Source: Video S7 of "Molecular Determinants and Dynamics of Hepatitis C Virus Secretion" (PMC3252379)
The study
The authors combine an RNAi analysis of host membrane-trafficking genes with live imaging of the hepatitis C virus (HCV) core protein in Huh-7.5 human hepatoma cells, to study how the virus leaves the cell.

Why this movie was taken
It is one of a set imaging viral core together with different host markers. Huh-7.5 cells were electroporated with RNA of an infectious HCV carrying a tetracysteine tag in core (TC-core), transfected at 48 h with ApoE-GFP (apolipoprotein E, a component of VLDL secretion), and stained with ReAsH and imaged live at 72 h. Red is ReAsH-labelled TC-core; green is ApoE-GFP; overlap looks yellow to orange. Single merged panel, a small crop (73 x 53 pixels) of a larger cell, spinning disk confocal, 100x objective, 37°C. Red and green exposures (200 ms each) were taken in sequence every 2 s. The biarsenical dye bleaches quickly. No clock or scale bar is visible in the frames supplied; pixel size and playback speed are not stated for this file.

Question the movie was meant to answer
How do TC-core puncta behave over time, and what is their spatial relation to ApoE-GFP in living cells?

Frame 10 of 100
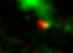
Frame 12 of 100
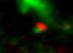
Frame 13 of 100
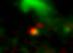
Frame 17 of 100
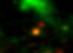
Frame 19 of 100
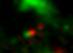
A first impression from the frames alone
ApoE position foreshadows where core goes next, and the offset is larger than back-to-back exposures should give. Seen: ApoE lies on one side of core in frame 10 and core extends there next. ApoE lies on the opposite side in frame 12 and core is there in frame 13. ApoE lies ahead in frame 37 and the two overlap farther along in frame 39. Frame 19 shows the same offset, but it closes with ApoE also falling back. Parked, the two coincide. Known: red and green were exposed in sequence every 2 s, so a lag is expected. Inference: with 200 ms exposures, steady motion should give only a small offset, yet ApoE often leads by about half a step. The jump at frame 73 shows almost no offset, so a fixed one-frame channel shift in the merge is unlikely. Burst-like motion, an undeclared longer delay, or an ApoE-bearing membrane pulling core remain open. If the lead is real, ApoE membrane would be the motile element and core its load.

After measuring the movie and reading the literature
ApoE seems to lead core: probably exposure timing
In fast jumps the green ApoE spot appears ahead of the red virus-core spot, but one particle with a different green marker shows the same lead of about 0.8 s, so a delay between the two colour exposures is the likelier cause, although the decisive test with exposure order reversed could not be run.

The first reader saw something real. When the core-ApoE particle jumps, green ApoE usually lies toward the place where red core appears next (6 of 8 large steps in frames 13-100), and at rest the colours agree to about half a pixel around a small static offset. In frames 13-45 ApoE sits where core will be 0.40 frame later, about 0.8 s (bootstrap 0.6-1.1 s); simulated lags are recovered correctly. This exceeds 0.2 s of steady motion.

Two details need correction. In frames 10-12 red is two overlapping bodies, one of which stays behind, so part of that separation is a second core object, and the frame-10 lead is small. Frame 19 is an overshoot and frame 73 has no lead.

The tests that would settle the cause, reversed exposure order or timestamps, cannot be run on these files. The nearest substitute went against a delay shared by all movies: with core green and dextran red, one particle showed no lag (0.0, -0.1 to 0.1 frame), though 0.4 would have been detected. Other settings or dye bleed-through could explain it; I could not separate them.

I still favour timing. One VAMP1 particle, with a different green marker, has the same lag (0.40, 0.30-0.45) and green ahead in 14 of 15 large steps. Its lead grows with step size (r = 0.79) to about 0.9 um and shrinks as the particle slows, as a delay would and a short tether would not. Methods describe sequential DsRed and GFP imaging with separate filter sets. Red first, then a filter change and green about 0.8 s later, is my inference.

Other results count against a simple delay. In S7 lead scales weakly with step (r 0.12-0.35), the fit explains about half of the offset variance in frames 13-45, and frames 45-100 give only 0.2 frame. In VAMP1 the offset also correlates with the previous step (0.28 against 0.38 for the coming one). Bursts and reversals within the 2 s cycle could cause this, but that is untested.

So a longer delay is about 80% likely, bursts with a 0.2 s delay about 9%, and host membrane truly ahead of core about 8%. This rests on two particles for and one against. Fig 9A and 9D already show the split colours without comment, and the general problem is in print (PMC3984138).

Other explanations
(a) True 0.2 s delay plus bursts within the 2 s cycle: simulated bursts at 0.1 frame reach the observed lag with p about 0.02-0.03 in each of S7 and S10; about 9%. Also timing, not biology.
(b) ApoE-bearing membrane pulls core, or more generally host membrane (ApoE or VAMP1) ahead of core: an ApoE-specific form is disfavoured by the equal VAMP1 lag (1 particle) and by scaling with step in S10; the general form is kept alive by the zero lag in swapped-colour dextran and by the weak scaling in S7. About 8%.
(c) Whole-frame channel slip: disfavoured; lag 1.0 fits worse than zero (1.66 v 1.40 px, 13-45) and frame 73 shows no offset.
(d) Static misregistration: present (up to 1 px S7, about 2 px S10), does not reverse with direction; removed before fitting.
(e) Two red objects: complicate frames 10-12, and a faint second red body persists to about frame 30; the lag remains in 13-45.
(f) ReAsH bleed-through into green would reduce, not create, the separation.

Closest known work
Nearest: PMC3984138 (opened, passages): non-simultaneous two-channel imaging of moving vesicles displaces the channels and disturbs colocalisation (EGF/integrin, 5.7 s frames). Same cause proposed here; left as new is only the estimate of about 0.8 s for two particles of this data set.
PMC3252379 (source, opened, passages): sequential exposure stated, co-transport counted; I found no lag measurement.
PMC10411793 (opened, passages): ApoE-mTurquoise2 moving with CD63 in hepatoma cells; no ApoE-ahead-of-core claim in passages read.
PMC3197604 (opened, passages): motile TC-core puncta; no ApoE lead in passages read.
PMC4984645 (abstract opening only): HCV release by a TGN-to-endosome route.

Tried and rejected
Single-centroid red tracking in frames 10-12 (two red bodies; two-spot fit). Swapped-colour dextran as decisive test: 0.0 lag, against a universal delay, but bleed-through or other settings not excluded. S13 movie: the bright mobile green spot in frames 23-36 has no matching mobile red spot. Rab11a and transferrin: viewed only, too crowded and dim.

